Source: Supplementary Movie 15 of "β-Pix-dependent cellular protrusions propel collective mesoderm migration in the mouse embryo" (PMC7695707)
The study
The authors film living mouse embryos at about E7.5, during gastrulation, to study how mesoderm cells migrate and what β-Pix (Arhgef7), an activator of the GTPases Rac1 and Cdc42, does in them.

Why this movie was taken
It is the mutant counterpart of a wild-type movie. β-Pix is deleted in the epiblast and its derivatives with Sox2-Cre. Green is membrane-GFP in a confocal view of the mesodermal wing (sagittal in the paper's 3D analysis). Related movies also carry Hex-GFP, a visceral endoderm marker; whether the very bright green cells at the edge are these is not labelled. Solid coloured shapes are 3D surfaces of selected mesoderm cells, outlined by hand from the membrane signal; their colours appear only to tell cells apart. Thin lines are cell tracks coloured by time (blue early, red late). White arrows are displacement vectors. Single panel; the printed clock runs from 0 to 1 h; the frame interval is not stated for this movie (5 min in the paper's 3D measurements). Scale bar 10 µm. The embryo axes are not marked.

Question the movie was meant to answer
How do individual mesoderm cells lacking β-Pix move in 3D over time, relative to their own earlier path and to their neighbours?

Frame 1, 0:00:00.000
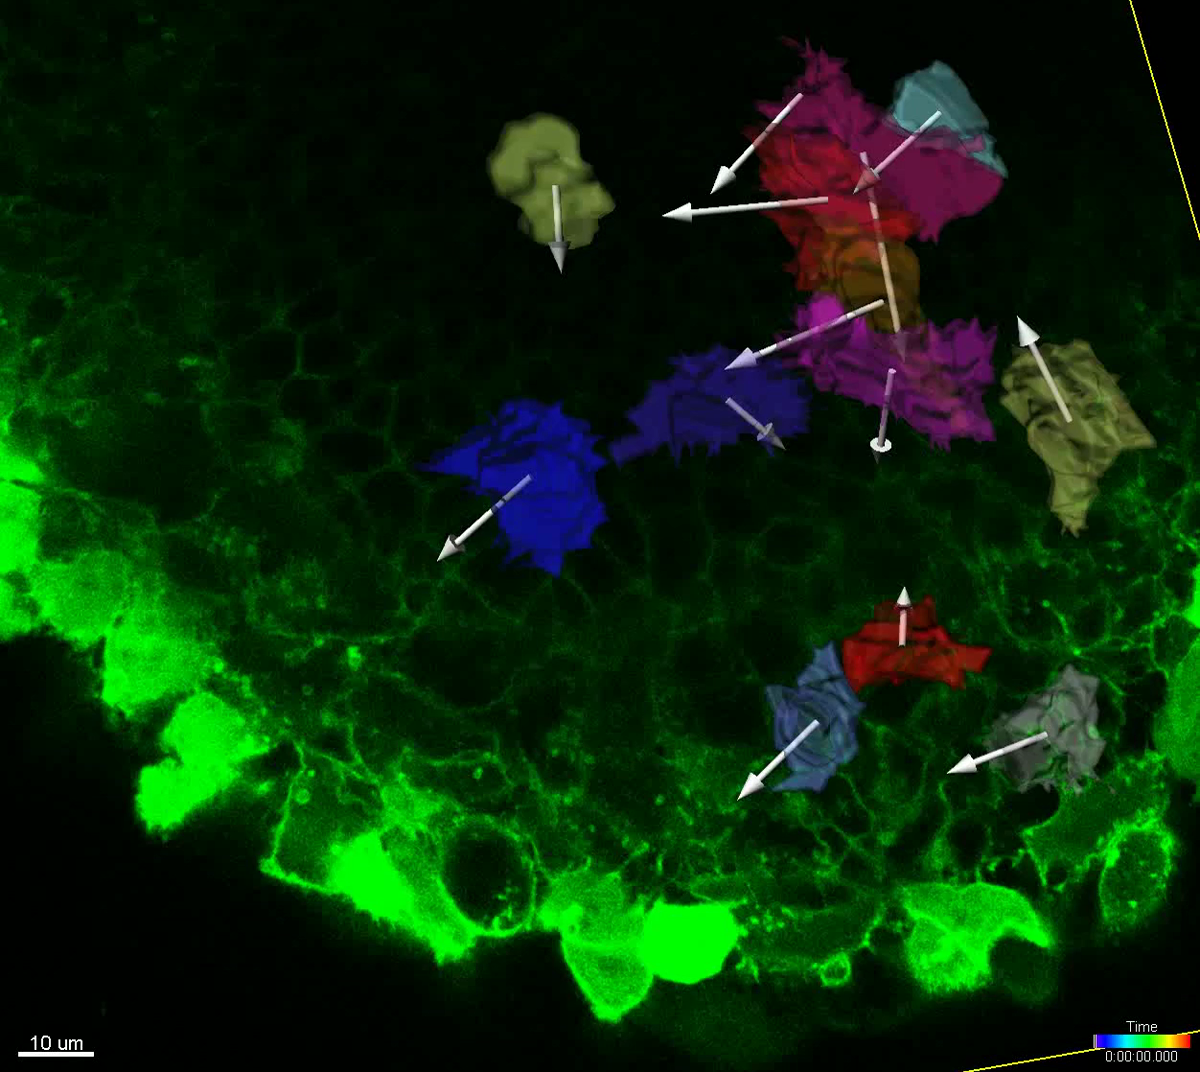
In a gastrulating mouse embryo, epiblast cells pass through the primitive streak, become mesenchymal and spread as mesodermal wings between the epiblast and the outer visceral endoderm. In wild-type embryos, mesoderm cells extend protrusions, keep touching their neighbours and move away from the streak. β-Pix activates Rac1 and Cdc42, which drive actin-based protrusion and help orient it. Sox2-Cre removes β-Pix from the epiblast lineage but should largely spare the visceral endoderm, so the film tests whether mutant mesoderm cells can still hold a direction and coordinate.

At the start, the mutant cells are not simply rounded up. Membrane-GFP traces fine processes and an irregular meshwork beneath the outer layer, and many reconstructed cells are elongated or jagged, although hand outlining exaggerates the spikes; a few are compact. Some cells touch or overlap in projection while others stand apart, but only selected cells are drawn, so gaps between them are not empty tissue. Closely packed polygonal outlines deeper in could be epiblast or tightly packed mesoderm. The intensely labelled cells at the embryo's edge, several filled with GFP, are probably visceral endoderm.

No movement is visible yet. The displacement vectors, probably computed over the whole hour, already diverge: many share a heading, but others oppose it, even between near neighbours. The largest cluster outline carries two vectors, so it may enclose two cells.

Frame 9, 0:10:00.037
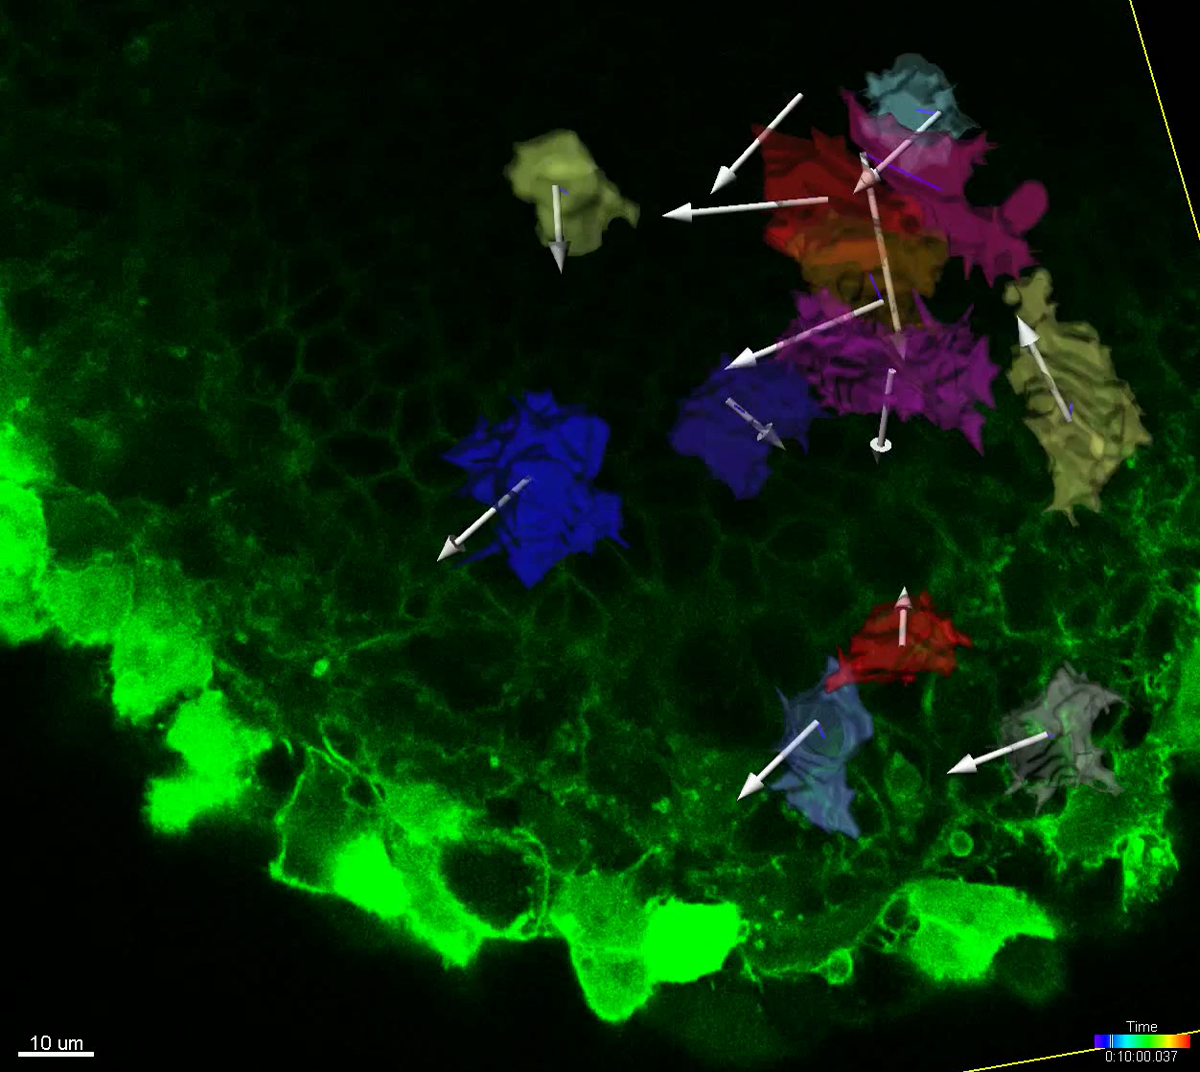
The mutant cells are mostly changing shape rather than travelling, so losing β-Pix has not stopped them from extending and withdrawing processes. One elongated cell in the middle of the group has pulled in the long process that reached toward its neighbour and put out a broader lobe at a different angle. At the flank, another cell has extended several micrometres along its eventual heading while its rear stays put, as a cell does when its front advances first.

In the upper cluster, the large outline has lost one half, and its centre jumps by about 12 µm. This is probably not migration: the lost half leaves a displacement vector standing over no outlined cell, so the first outline seems to have joined two neighbours. The cell that remains is elongated and bears a rounded lobe. Most other tracks are still very short. The 5-minute time point repeats the first image, so nothing shows when within the ten minutes these changes occurred.

Other Rac1 and Cdc42 activators probably sustain this protrusion, while β-Pix may matter more for keeping it aimed. The unchanged vectors support the earlier reading that they summarise the whole movie.

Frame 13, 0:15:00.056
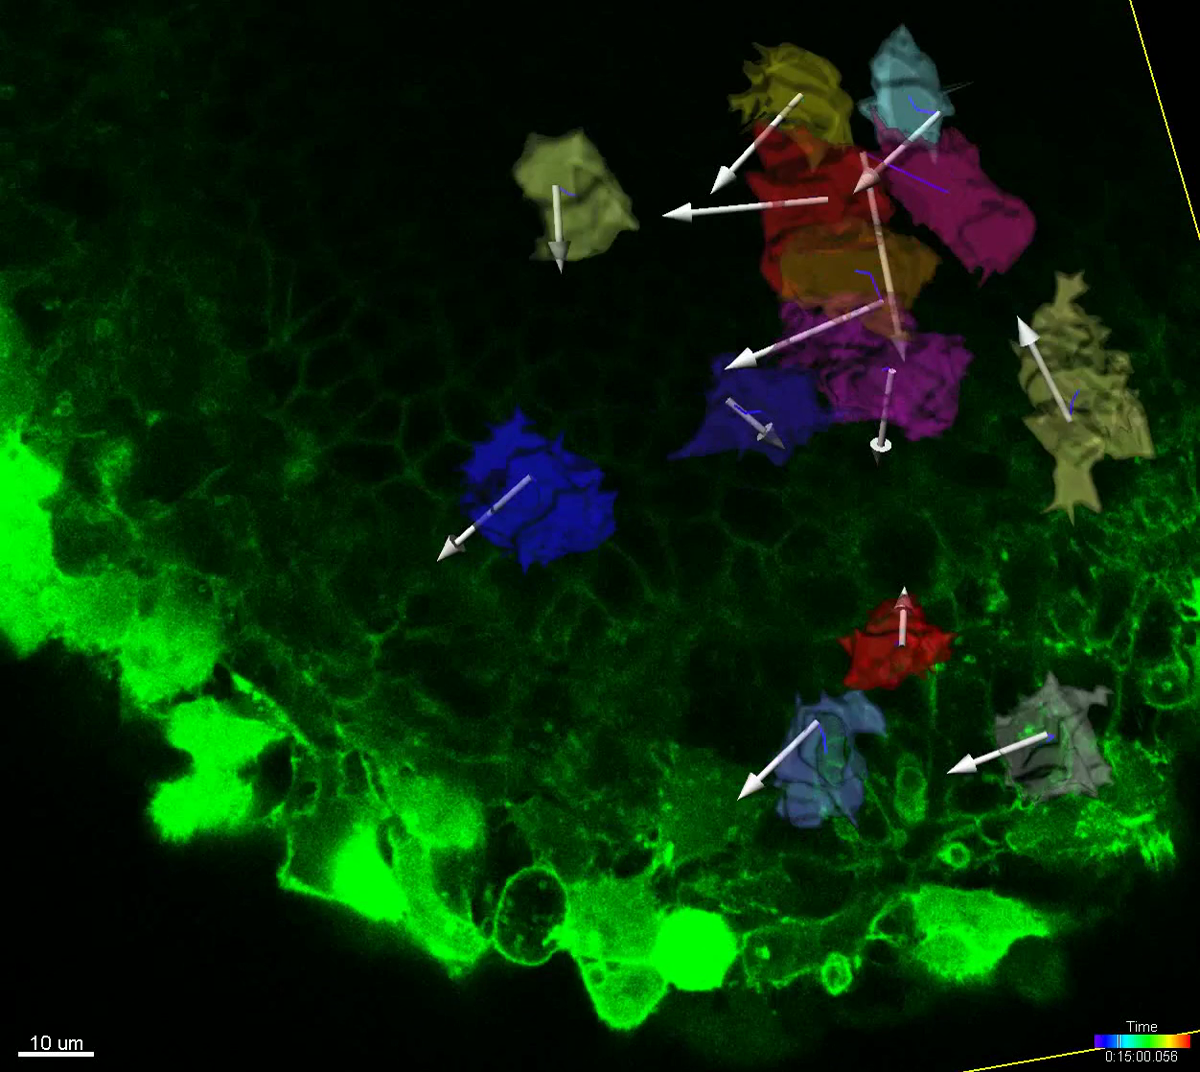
The mutant mesoderm cells are pulling processes in and putting out new ones without settling on one front. The solitary cell midway between the cluster and the outer layer draws in its spikes, including the one along its eventual heading, and becomes more compact. Its neighbour at the cluster's base trades a blunt lobe for a taper pointing away from its net displacement, perhaps a trailing tail. A cell beside the outer layer loses its pointed end and gains a lobe that also faces away from its heading.

Paths are not straight either: within the cluster, one track has turned sharply. The large cluster cell becomes a compact oblong and its centre moves less than 1 µm. The flank cell creeps on, so persistence varies between cells. This fits unstable front–rear polarity, though wild-type mesoderm also stops and tumbles (PMC6450669).

The extra cell in the cluster is newly outlined, not newly born. It lies exactly where its vector began and where half of the large outline stood at the start, which supports the reading that two neighbours were first drawn as one. Its vector and track therefore start only now, at 15 min.

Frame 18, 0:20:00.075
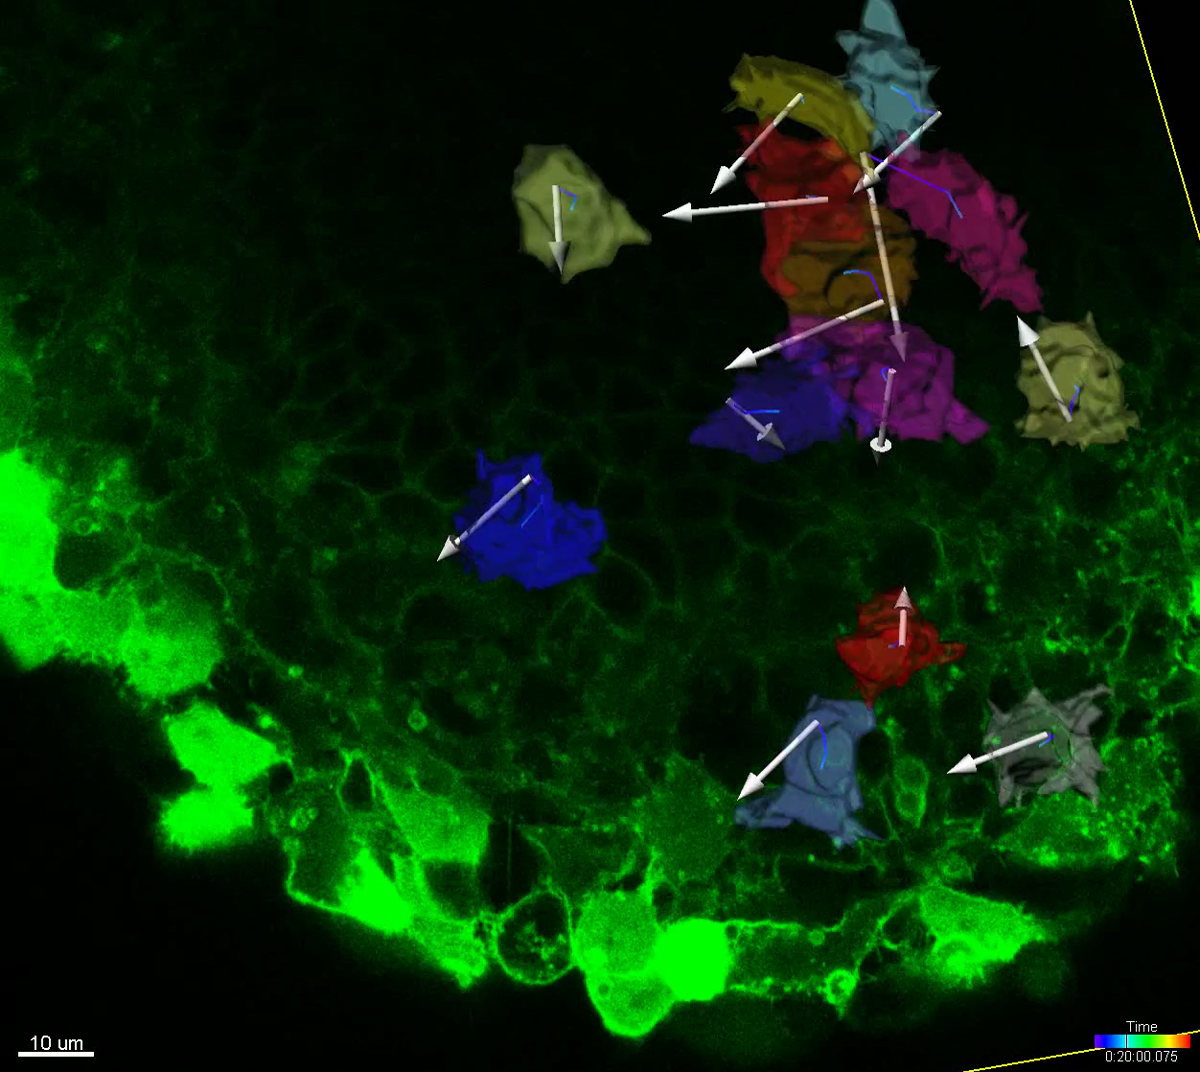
Several mutant cells now commit, at least briefly, to a direction, so unstable polarity is not universal. Near the outer layer, one cell pushes a broad foot along its net displacement and withdraws a process from its opposite end, a coherent front–rear response without β-Pix. The solitary cell midway between the cluster and that layer moves about 4 µm toward the layer, and the one deepest in the wing moves about 2.5 µm along its heading. The large cluster cell narrows and moves about 4 µm, turning toward its net displacement.

Others remodel without much travel. The cell beside the cluster withdraws long processes from both ends, shortening from about 30 to 17 µm while its track barely grows. An upper cluster cell stretches over its neighbour and now meets another in projection. Remaining Rac1 and Cdc42 activity probably still builds fronts, and contractility may retract them, but neighbours do so out of step. The outer layer and the deeper tissue both shift by 1–2 µm the same way, so half or more of the smaller displacements could be tissue drift.

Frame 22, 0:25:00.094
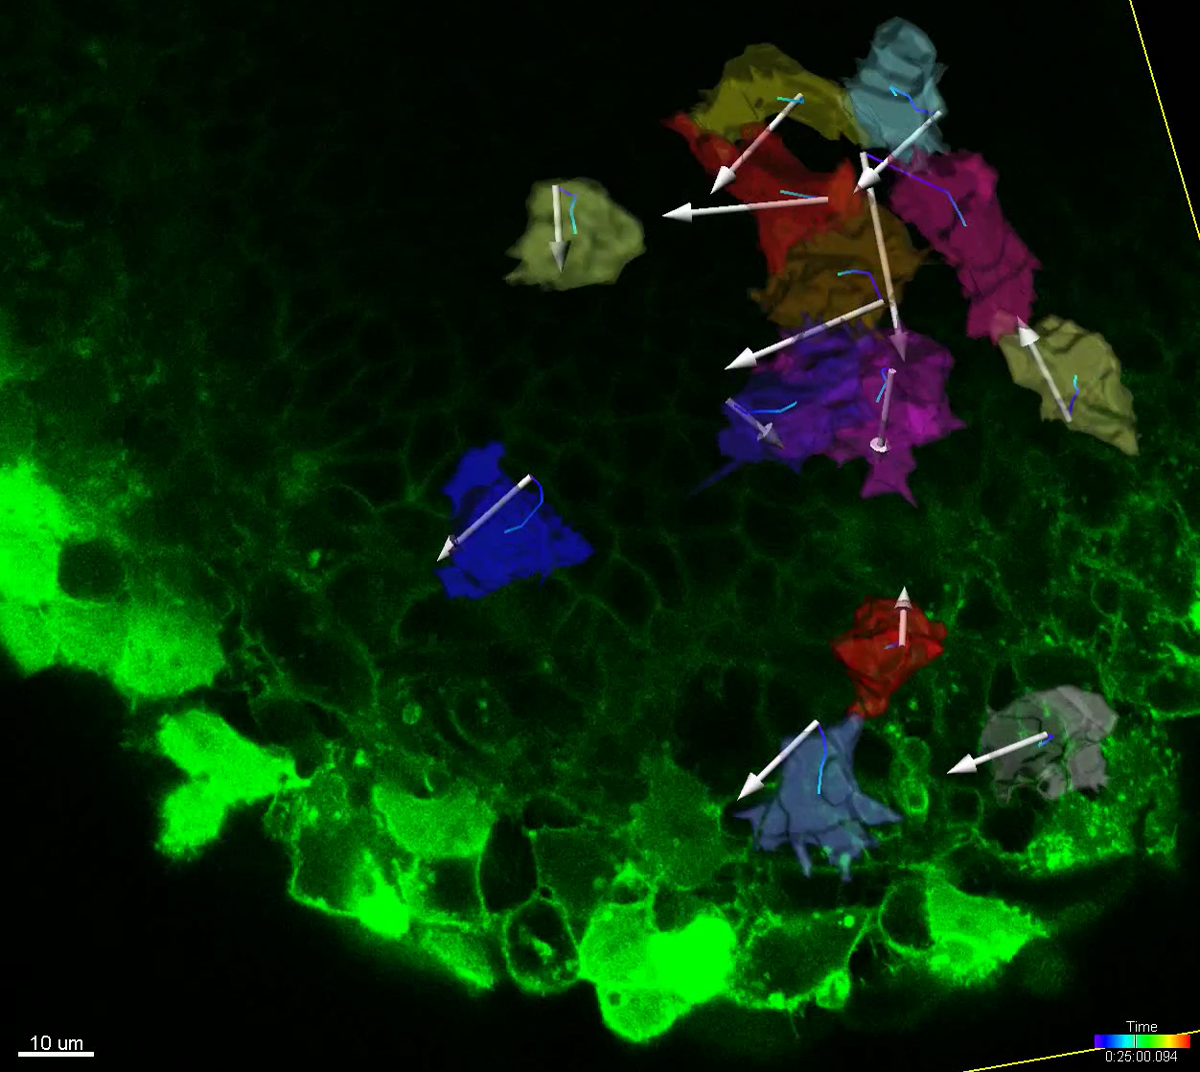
Several mutant cells now swing into line with their net displacement, so front–rear polarity can still form without β-Pix. The solitary cell midway between the cluster and the outer layer, whose path first ran sideways, turns and pushes a lobe along its heading. The cell beside the cluster, compact five minutes ago, stretches again to about 25 µm, this time along its heading. A late start is not in itself a defect, since wild-type mesoderm cells also extend and retract several times before the body moves (PMC6450669).

Some neighbours now share a direction: two adjoining cells in the upper cluster each move about 3.5 µm toward the same side, and the cell next to them follows by about 1 µm. Others do not. The stretched cell beside the cluster now meets, in projection, the large cluster cell, although the two have nearly opposite headings. At the cluster's base, one cell slides under or over its neighbour, leaving a thin process behind, probably a retraction fibre.

Near the outer layer, the cell that made one broad foot now fans out several processes, suggesting that Rac1 and Cdc42 activity is spread over competing fronts. The nearby spiky cell rounds off with little travel.

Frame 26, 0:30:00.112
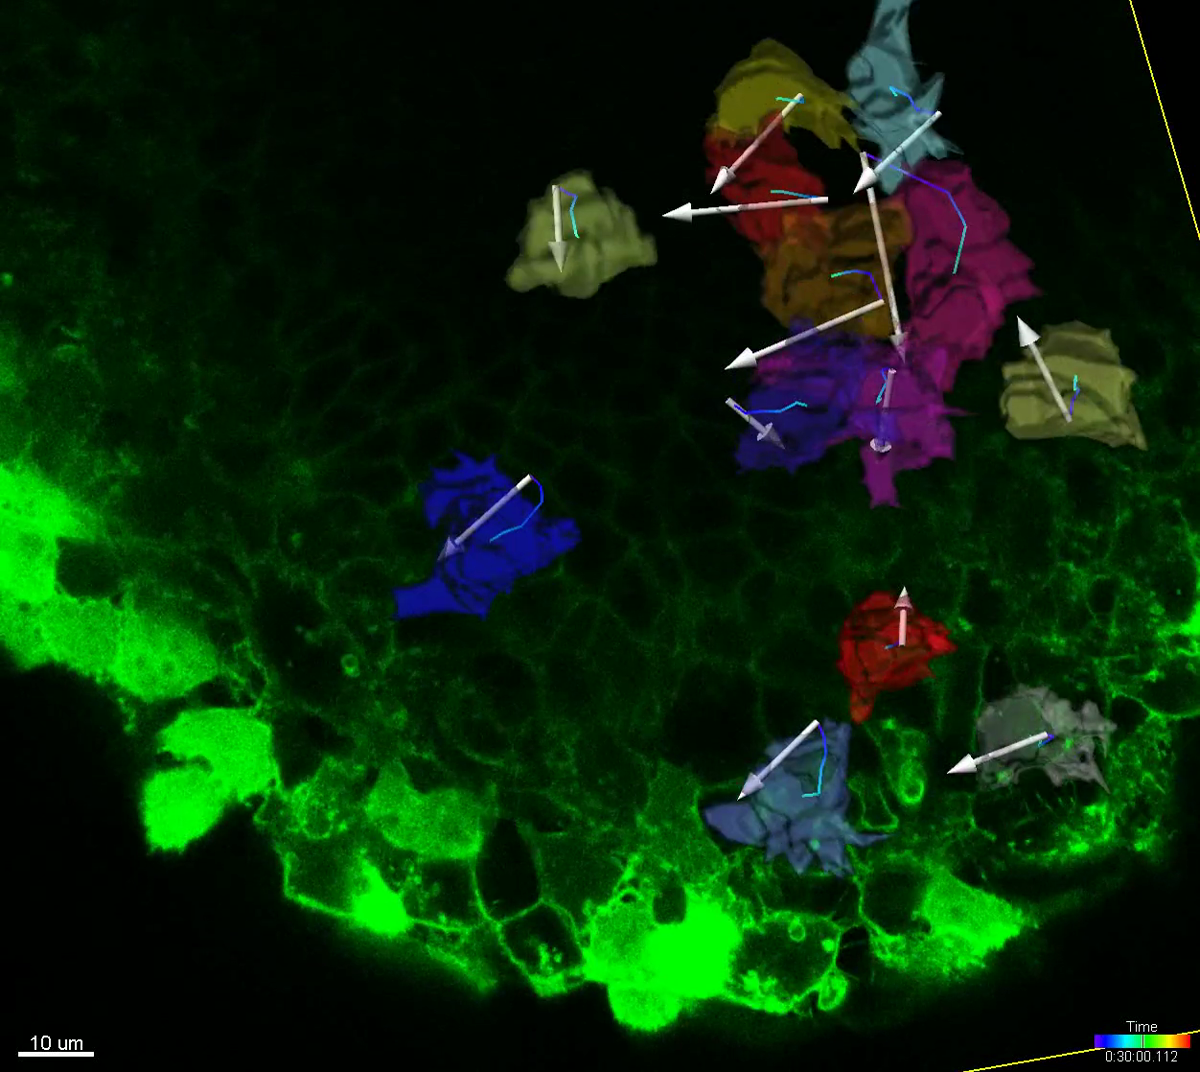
Mutant cells can still settle on a front and follow it for several minutes. The solitary cell midway between the cluster and the outer layer turns its recent lobe into a broad foot reaching about 6 µm further along its heading, while its body follows by only 2–3 µm. Near the outer layer, the cell with competing processes now favours one lobe and its track bends toward its net displacement, perhaps as Rac1 and Cdc42 activity concentrates there.

The large cluster cell moves about 6 µm, swings its front toward the cluster's base and loses contact, in projection, with the cell of opposite heading, which shortens and barely advances. Contact repulsion is a weak explanation, because wild-type mouse mesoderm cells mostly stay attached after colliding and show no contact inhibition of locomotion (PMC6450669); a front turning on its own would look the same. The base cell withdraws its thin process as its body moves on, supporting a retraction fibre.

Coordination remains poor: the uppermost cell stretches a long process away from its net displacement, while a neighbour withdraws its pointed end and compacts.

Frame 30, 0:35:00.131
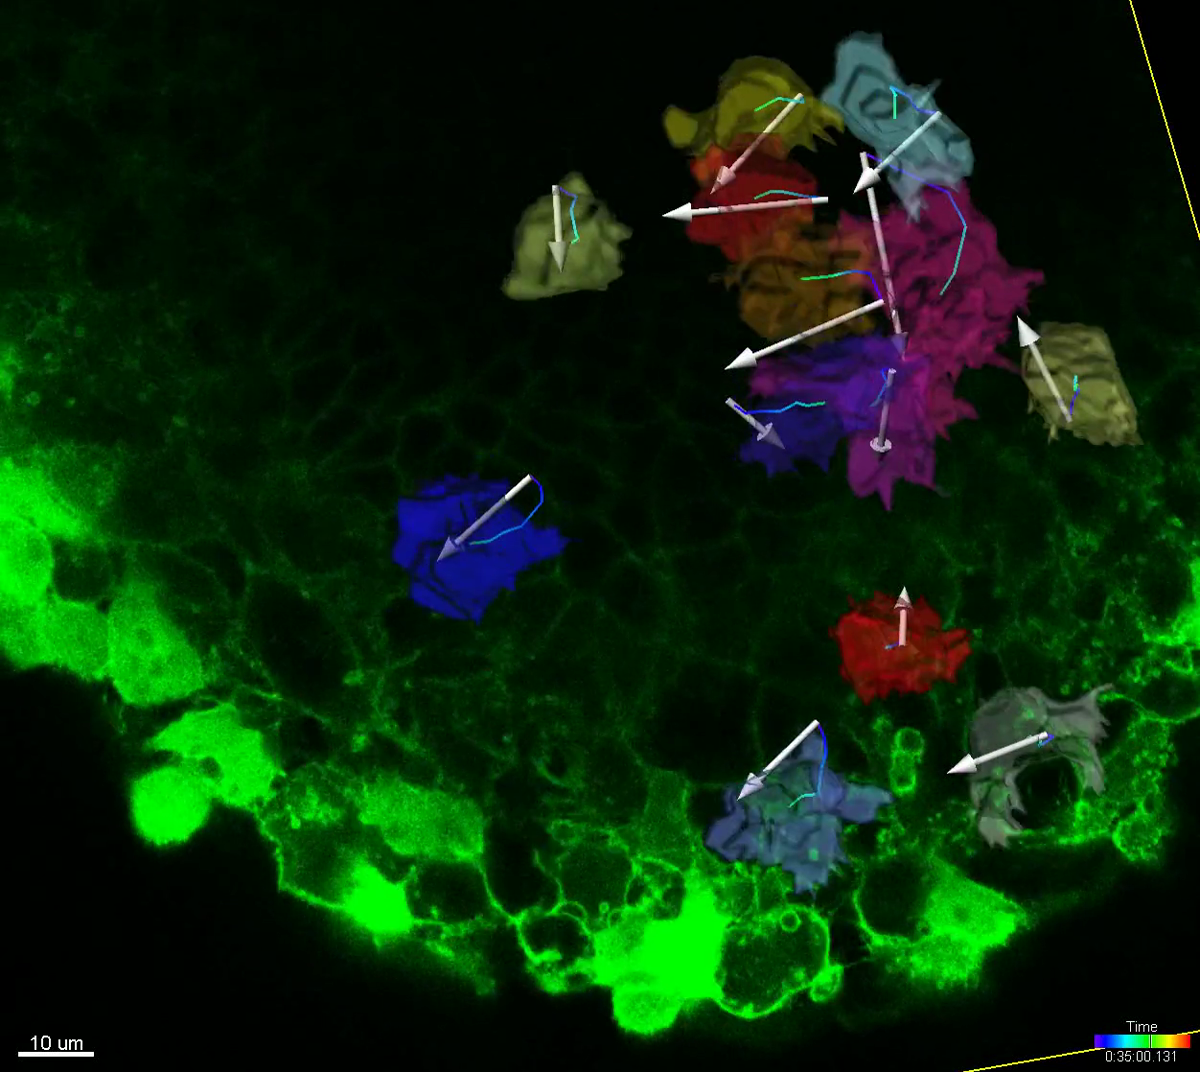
Three adjoining cluster cells now move together, so the shared movement seen in two of them ten minutes ago has returned and widened. They advance about 2–4 µm toward the same side, and one sends a process some 6 µm ahead. Yet the cell at the base still moves the opposite way, so any shared guidance or adhesion-based coupling is local at best.

The uppermost cell withdraws its long, misdirected process, and its track turns sharply back toward the cluster. That process was therefore either an abandoned front or a tail, and contractility probably pulled it in.

The solitary cell midway to the outer layer loses its distinct foot as its body broadens and moves 2–3 µm forward, completing a protrude-and-follow step. Near the outer layer, one cell advances slightly while forming a lobe behind, and the spiky one arches around a dark, round profile, perhaps another cell, moving about 2 µm. Making protrusions and turning them into travel are only loosely linked here, but wild-type mesoderm also extends and retracts protrusions repeatedly before the body moves (PMC6450669).

